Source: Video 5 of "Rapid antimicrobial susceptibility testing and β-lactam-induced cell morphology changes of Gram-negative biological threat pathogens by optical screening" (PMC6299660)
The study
The authors test whether time-lapse imaging with an automated optical screening instrument (oCelloScope) can be used for antimicrobial susceptibility testing of three Gram-negative pathogens, Yersinia pestis, Burkholderia pseudomallei and Burkholderia mallei, in microtitre wells with and without antibiotics.

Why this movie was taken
It is a no-drug comparison for wells containing antibiotic. It shows wild-type B. mallei NCTC 10260, a human isolate, in cation-adjusted Mueller Hinton broth with TES at 35 °C. No fluorescent marker is used. Right: grey-scale optical image of the well. Left: the instrument's plot for well G1 against elapsed time (hh:mm); the normalized SESA value is calculated from the total surface area of objects detected by contrast against the background. The axis runs to about 18 h and the plotted points look about 10 min apart, although the methods state 12 h runs for this species and readings every 20 min. No scale bar is visible.

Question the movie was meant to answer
What do the cells look like, how are they arranged, and how does the measured surface area behave over time without antibiotic?

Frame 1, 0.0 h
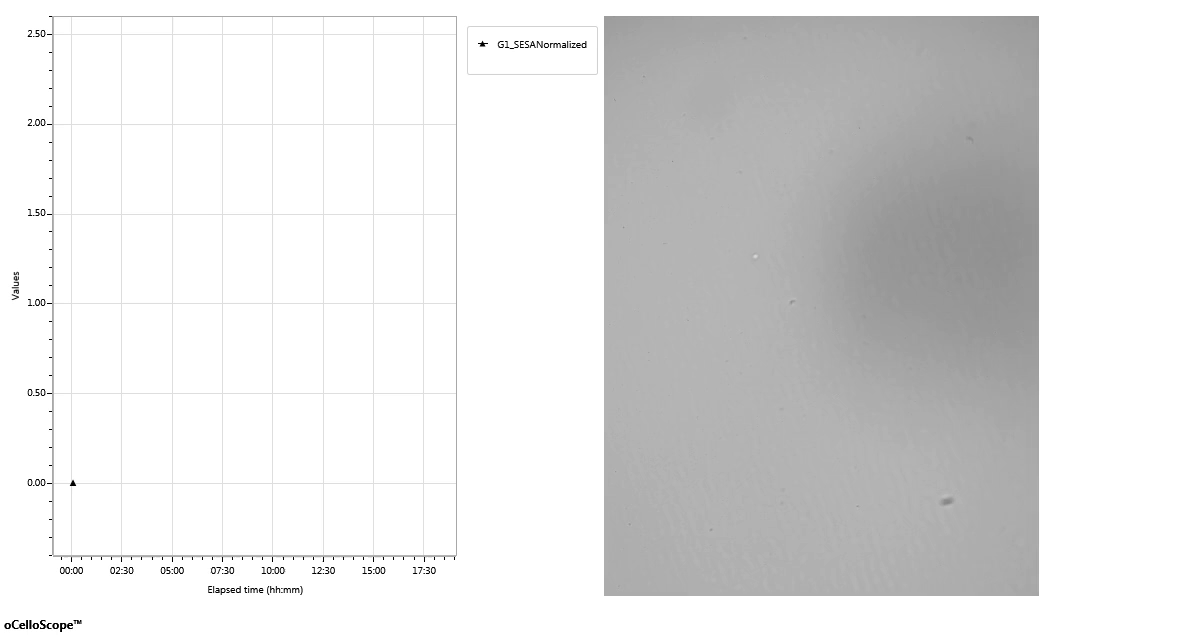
The well holds *Burkholderia mallei*, the Gram-negative rod that causes glanders, at the start of drug-free culture in rich broth at 35 °C. Each cell takes up amino acids and other nutrients, extends its peptidoglycan wall and outer membrane, copies its chromosomes, then builds an FtsZ-organised septum and divides. *B. mallei* is known to lack flagellar motility and to grow rather slowly, so daughters should spread mainly by settling, drifting and pushing one another, and may stay close together if their surfaces adhere. Antibiotics would interrupt wall synthesis, protein synthesis or DNA replication; this well shows what the unimpeded cycle looks like, both in cell arrangement and in the surface area that cells cover.

At present the population is too sparse to register as growth. Only a few isolated, weakly contrasting specks lie in the broth, and without stain or scale I can't tell single rods or small clumps from debris. There are no chains, clusters or microcolonies; the broad shaded patch is probably uneven illumination, not biomass. The single SESA point at 0.00 is a normalized baseline, not proof that cells are absent. The inoculated cells are probably in lag, adjusting their ribosomes and enzymes to fresh medium, but one frame can't show that.

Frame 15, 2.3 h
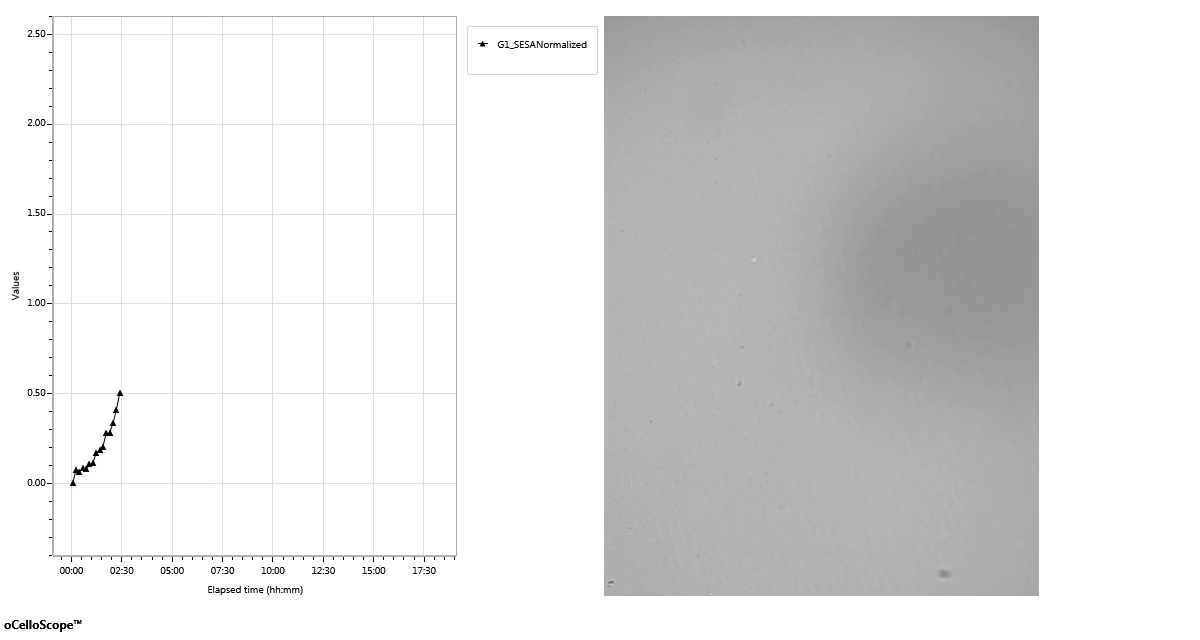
The *B. mallei* population probably leaves its lag within the first hour or so and starts adding biomass, and both the surface-area signal and the well now support this. SESA steps to about 0.07, creeps to about 0.11 by 1 h, then steepens to about 0.20 at 1.5 h and 0.50 now. Cells with rebuilt ribosomes and enzymes would elongate before dividing, and both lengthening and new daughters would add area.

Fine specks also multiply, mostly after about 1.5 h and most clearly on the bright side away from the shaded patch, still without chains or microcolonies. The area they cover roughly triples since the start, as expected if SESA is close to the base-10 logarithm of the fold change. On that reading, detected area doubles about every 50 min between 1.5 h and now. This is not yet a division time: cells settling into focus or crossing the detection threshold would add to it, and an imipenem-treated well of another *B. mallei* strain also rises to about 0.65 by 2 h before falling. The largest object drifts and turns, then comes to rest without clearly enlarging; broth currents could carry it, so it shows neither motility nor growth and may be debris.

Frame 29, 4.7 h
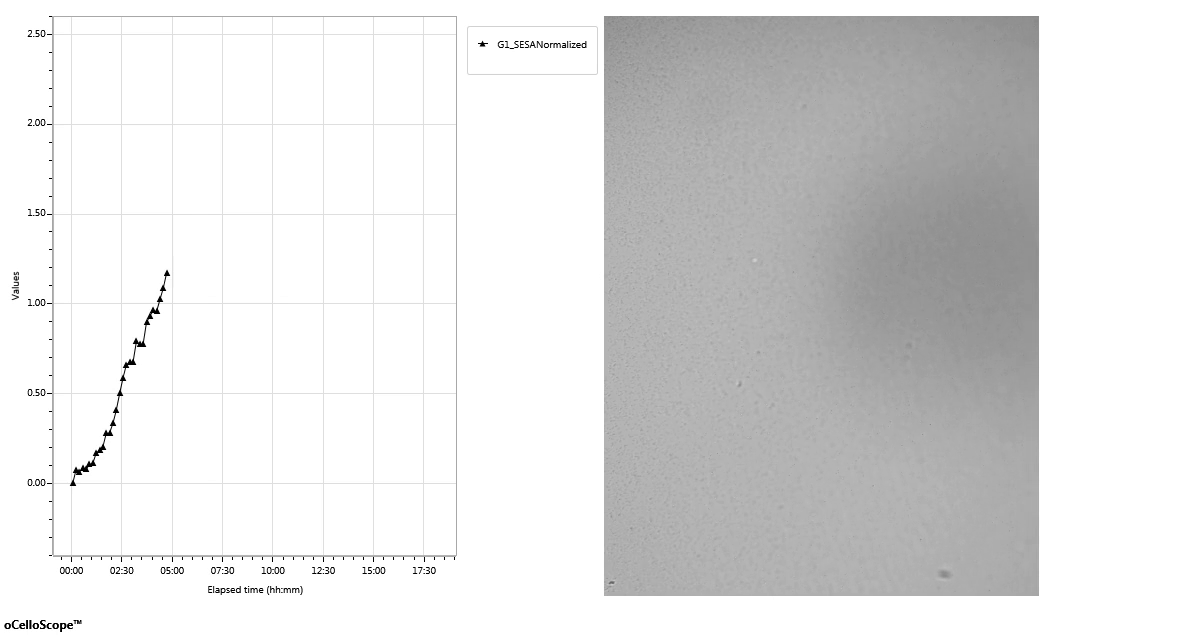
The *B. mallei* population is now plainly multiplying: fine, faint grains fill the well, clearest away from the shaded patch, where only scattered specks lay before. This supports the earlier inference of growth, although settling could still add to it. The grains are probably single rods or newly divided pairs, too small to resolve. They are spread rather evenly, with no obvious chains or large clumps, so daughters appear to separate and disperse, probably by drift and Brownian motion given the species' lack of flagellar motility.

SESA climbs from 0.50 to about 1.17, fastest until 2.7 h and more slowly on average afterwards, with brief pauses. Read as a logarithm, this is nearly a fivefold gain in area, with the doubling time lengthening from under an hour to about 1.2 h. Divisions are unlikely to be synchronised, so the pauses probably reflect detection or focus. Grains still cover only a small part of the well, so overlap alone is a weak explanation for the slowing; growth per cell may be falling, or more cells may be suspended outside the focal region. Most larger objects stay put without enlarging, while one drifts steadily toward the shaded patch; none behaves like a growing microcolony, and they are probably debris.

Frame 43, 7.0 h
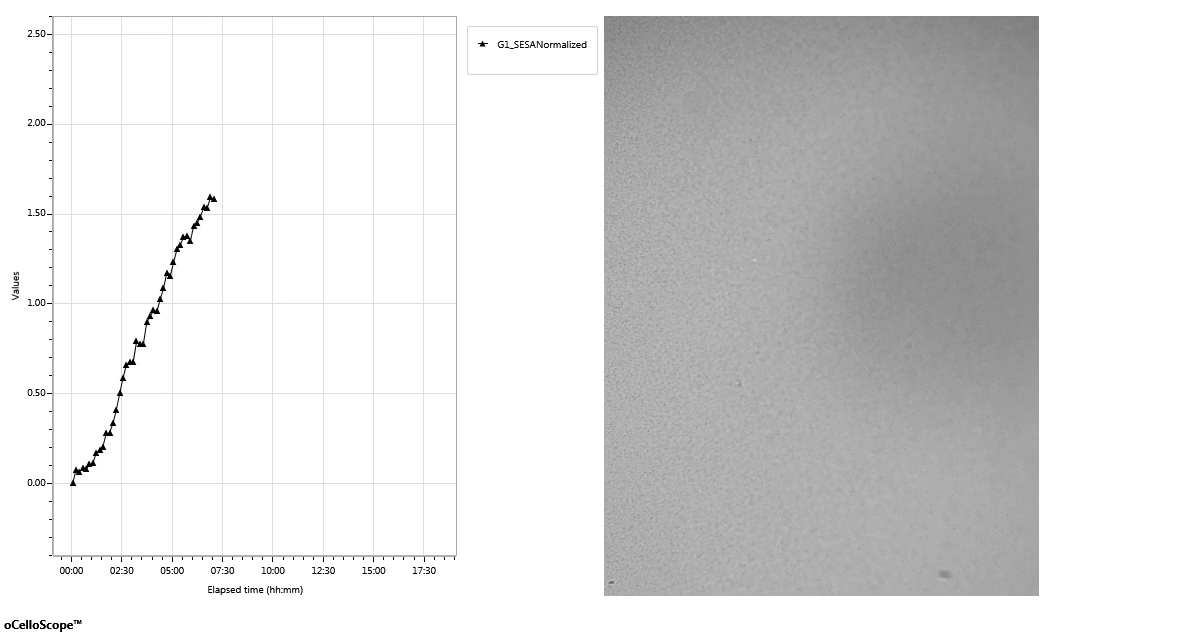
The *B. mallei* population keeps adding biomass without drug. The fine grain has thickened into a nearly continuous, even stipple over the brighter part of the well, and SESA rises from about 1.17 to 1.58. Rods are probably still elongating, dividing and separating, since no filaments, chains or large clusters stand out, though single cells remain unresolved. The grain pattern is almost wholly rearranged from one reading to the next while lodged debris stays in place, so most cells are not fixed to the floor; non-motile rods would be moved by Brownian motion and slow currents.

The average rise slows again, from about 0.28 to 0.18 units per hour, with a brief dip near 5.8 h that recovers and so probably reflects detection rather than cell loss. Since SESA behaves like a base-10 logarithm, area still grows about 2.6-fold, doubling roughly every 1.7 h. Crowding could hide some new cells as the stipple closes up, and falling oxygen or preferred nutrients could slow growth per cell; the curve cannot separate them. The well has also begun to dim slightly, by about 3%, as expected if a thickening suspension scatters more light.

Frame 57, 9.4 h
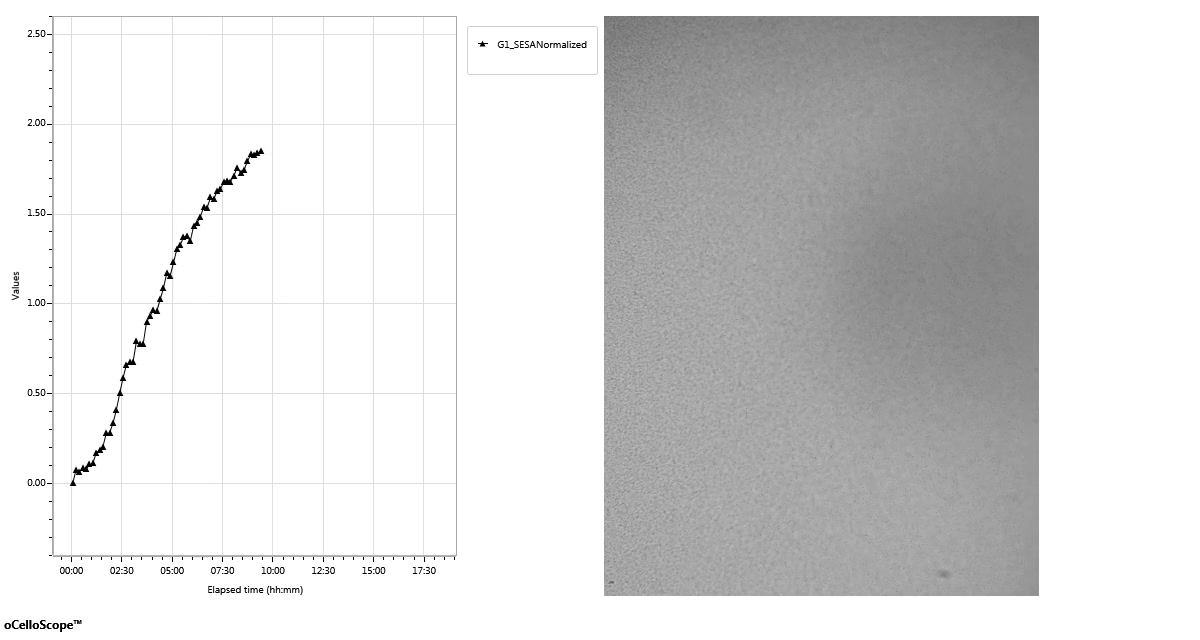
The *B. mallei* population is still gaining detectable biomass, but proportionally more slowly. SESA goes from about 1.58 to 1.85, roughly 0.11 units per hour against 0.18 before; on a logarithmic reading the detected area still almost doubles, taking about 2.6 h to do so. Its short flat stretches and small dip near 8.4 h are no larger than earlier fluctuations, so they don't show cell death, and the levelling in the last half hour isn't yet a plateau.

The stipple keeps strengthening: its relative contrast rises by nearly half on the bright side, and the whole well dims by about 6%, twice the loss of the previous interval. Both fit a denser suspension that scatters more light. It stays fine and even, with no filaments, chains or growing clusters. New daughters therefore probably join a crowd of overlapping rods, which fits crowding as one cause of the slowing. Growth per cell may also be falling, because in dense, unshaken cultures, respiring bacteria commonly use oxygen faster than it diffuses in. Without cell counts or oxygen measurements, I can't tell how much of the slowing is physiological.

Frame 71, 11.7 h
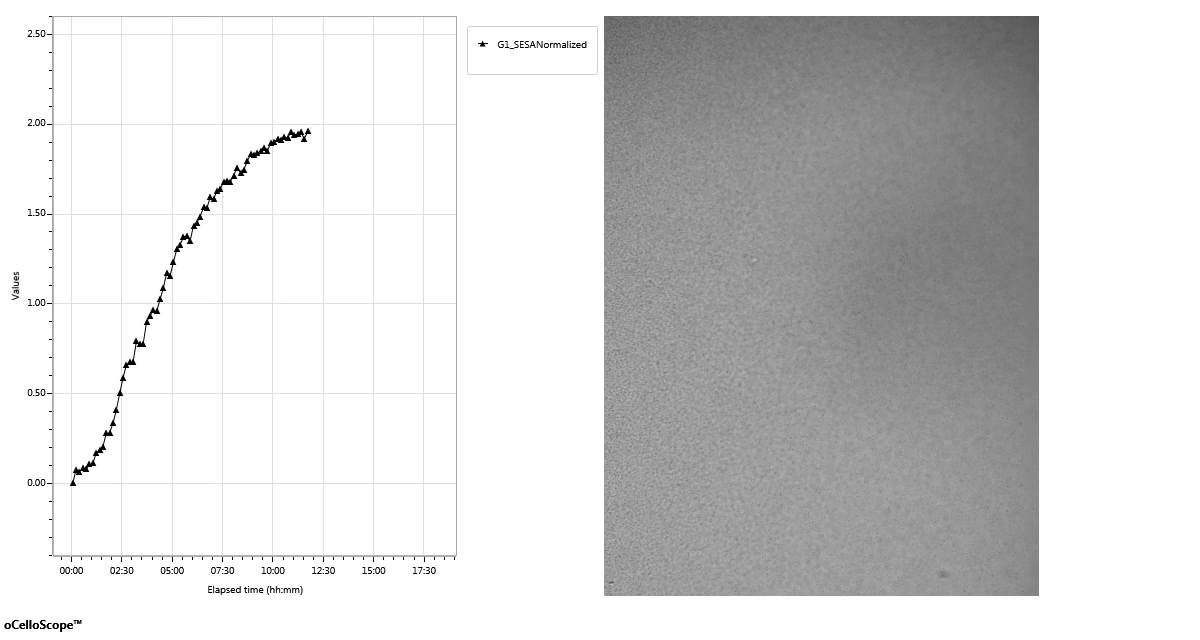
The *B. mallei* population is nearing a plateau in detectable area, but probably not yet in biomass. SESA rises only from about 1.85 to 1.96, roughly 0.05 units per hour, or less than half the previous rate. Nearly all of that gain comes before about 10.9 h. The signal then hovers near 1.95, and its brief dip to about 1.92 recovers at the next reading, so it gives no sign of lysis.

The stipple stays fine and even, still without filaments, chains or clusters, so the daughters appear to remain dispersed at high density. Meanwhile the whole well dims by another 8%, and the shaded patch loses its sharp edge. A ceftazidime-treated well of the same strain shows no such darkening over the same hours, so a denser suspension scattering more light is the likeliest cause.

Division therefore probably continues while overlapping rods add little new detected area. Some cells may already be slowing: as oxygen or preferred amino acids run short, (p)ppGpp signalling in bacteria typically cuts ribosome synthesis and delays division. The plateau alone can't show that growth has stopped.

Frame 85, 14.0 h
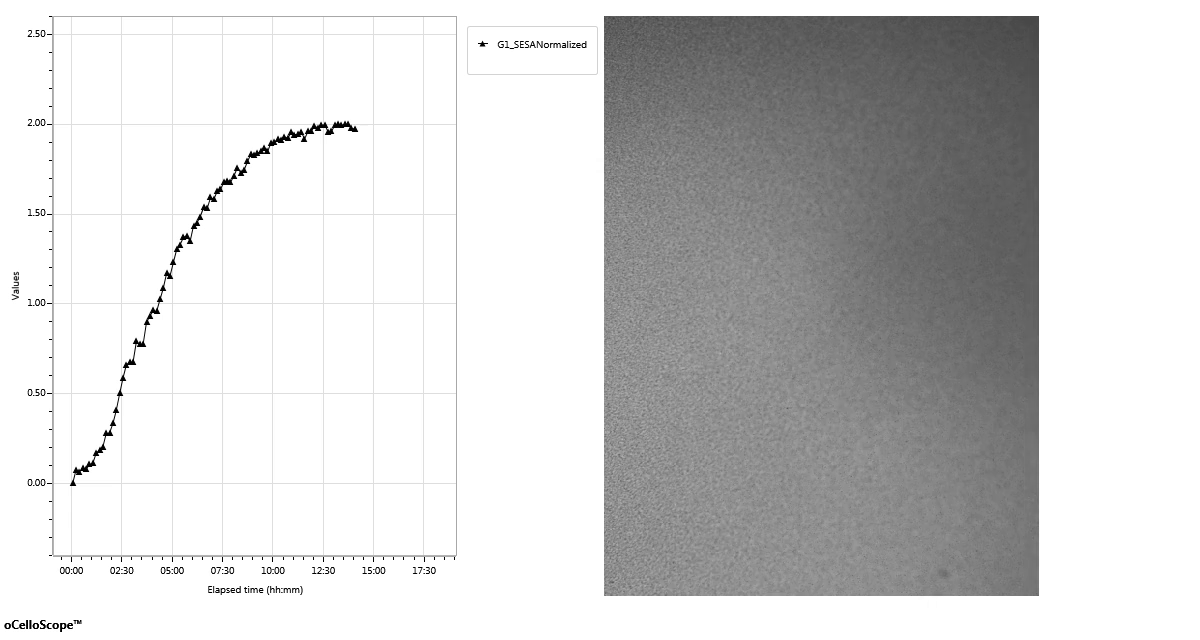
The *B. mallei* population has effectively reached a plateau in detectable area, while the culture appears to keep getting more turbid. SESA gains only about 0.04 to reach 2.00 by 12.5 h, dips to about 1.96 and recovers, holds near 2.00, then ends at about 1.97. That last drop is no larger than earlier wobbles, so it doesn't show lysis. On a logarithmic scale, 2.00 means roughly a hundredfold more detected area than at the start.

The rods still form a fine, even stipple without filaments, chains or clusters, so the daughters show no sign of aggregating as the culture matures. The well darkens by about 13% overall, more than in the previous interval. The shaded side dims most, so meniscus or condensation may contribute, but the bright side dims too and the ceftazidime-treated well of this strain does not. Rising biomass is therefore the best explanation.

The flat SESA is probably a ceiling of detection among overlapping cells rather than proof of stationary phase. Growth per cell may be slower than before as oxygen or nutrients fall, but viable counts would be needed to tell.

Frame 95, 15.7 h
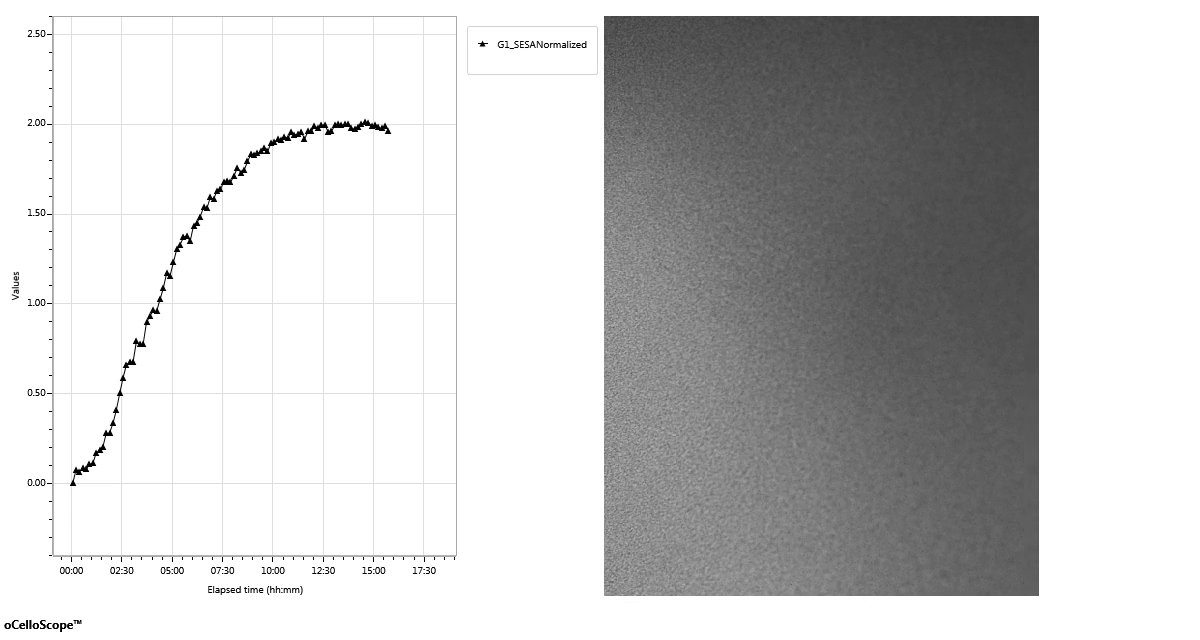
The *B. mallei* population holds its plateau in detectable area, with no net gain for the first time over one of these intervals. SESA recovers from about 1.97 to a high near 2.01 at 14.6 h, then slips to about 1.96. That slide is gentler and longer than earlier dips, but hardly larger, so it doesn't establish cell loss.

Where the well stays bright, the rods keep their fine, even stipple, with no clumps, filaments or clearings that would suggest aggregation or widespread lysis. The well darkens faster than at any earlier time, by about 15%, as the shading sweeps from the shaded side across the field. It mutes the grain beneath it, so weaker detection there could explain the slight fall; drug-free *B. pseudomallei* in the companion movie also loses a little SESA as its well turns dark.

Darkening alongside a flat SESA suggests that biomass is still accumulating in the depth of the well, perhaps with some gathering at a surface. The uneven advance means meniscus or condensation may share in it, so the image can't give a growth rate. Intact dead cells would also still count as area, so a steady signal doesn't prove that all these rods remain viable.

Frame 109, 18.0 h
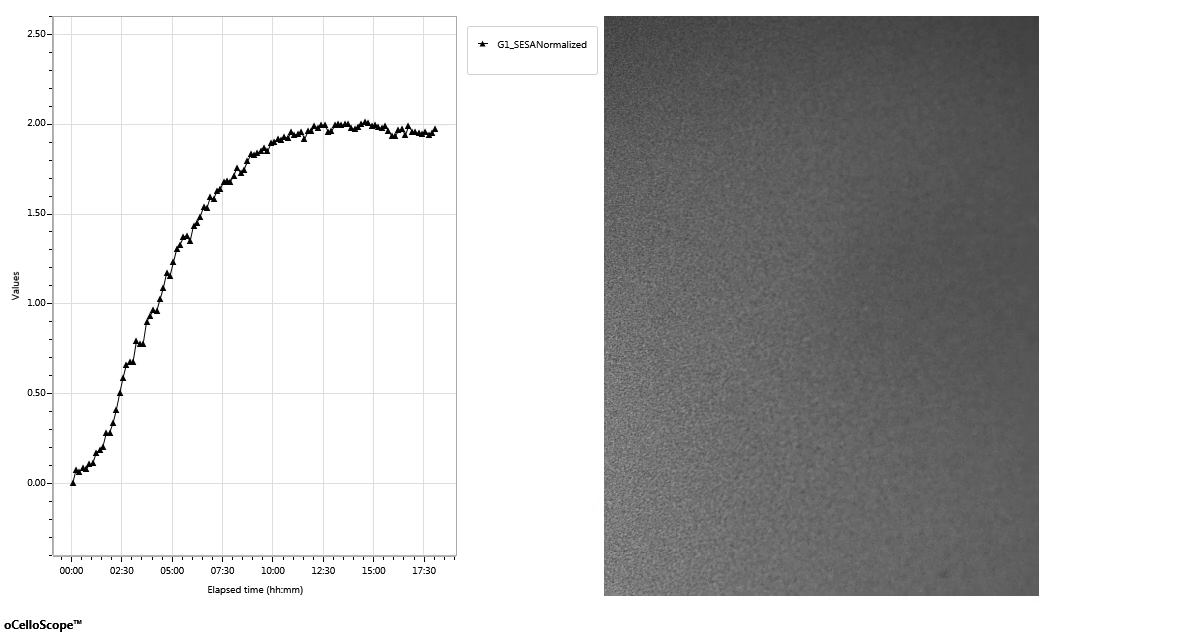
The *B. mallei* population ends the run on a broad plateau, and only now does the darkening level off too, so a dense stationary-phase culture becomes the likeliest state. SESA falls to about 1.93 near 16 h, then fluctuates around 1.95 and finishes at about 1.97. It stays slightly below the earlier 2.00, so the late slide was a small lasting shift rather than another brief wobble.

That shift coincides with the last sharp dimming, which spreads over the formerly bright side and is nearly complete by about 16 h; over the next two hours the well's brightness changes by only a few per cent. Weaker detection in the darker suspension may explain the lower SESA. Slight shrinkage of starved cells or limited lysis remains possible, but no clearings, clumps or filaments appear, and the fine stipple persists.

Across the movie, undrugged cells went from sparse specks to a dispersed, turbid suspension whose detected area rose about a hundredfold, proportionally fastest early. The rise fits repeated growth, division and separation, though individual divisions were never resolved. Oxygen or nutrient limitation probably ends the growth, but SESA flattened hours before the darkening did; neither signal can report viability.

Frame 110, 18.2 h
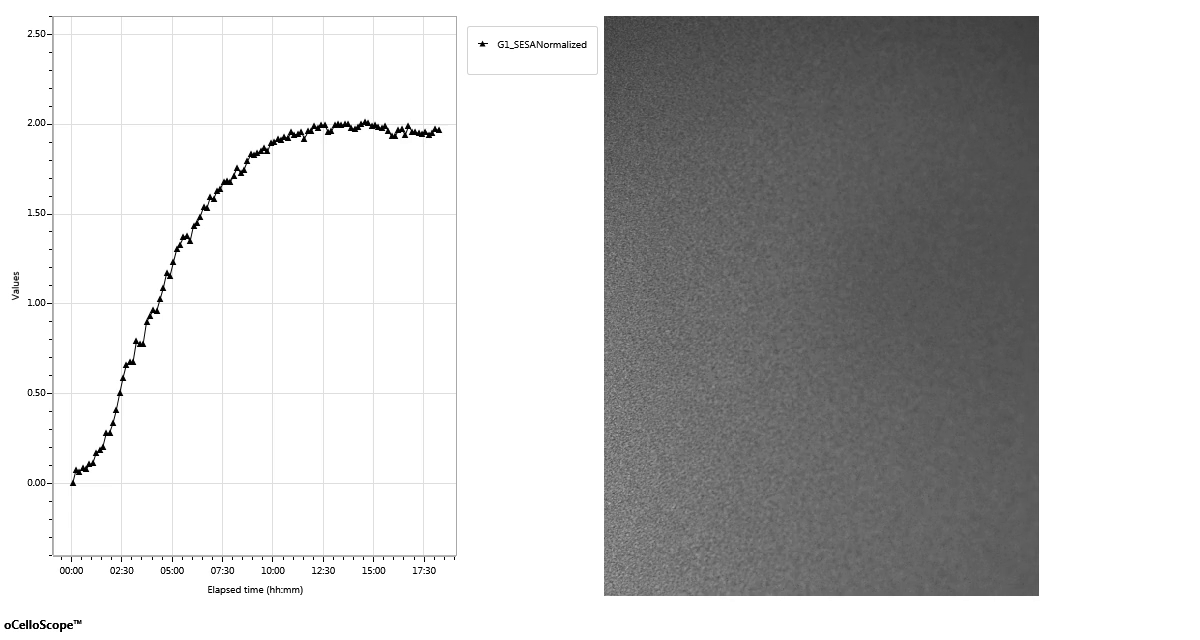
The *B. mallei* population shows no net change over this last reading. SESA stays at about 1.97, the well gets no darker, and the rods keep their fine, even stipple without clumps, filaments or clearings. Ten minutes is short beside the division time of this slow-growing species, so the steady value adds little evidence that division has stopped; it does argue against abrupt, widespread lysis.

The stipple looks the same overall, but its pattern of grains is not carried over from one reading to the next. The cells are therefore probably not fixed in place: Brownian motion and slow currents would reshuffle non-motile rods in suspension, whereas attached cells or a firm biofilm would keep their positions.

The cells are probably in stationary phase, spending their limited energy on maintaining membranes and envelopes rather than on new ribosomes and septa. For comparison with drug wells, the most informative part of this control is the early rise, before the signal saturates; the plateau says little about growth rate or viability.

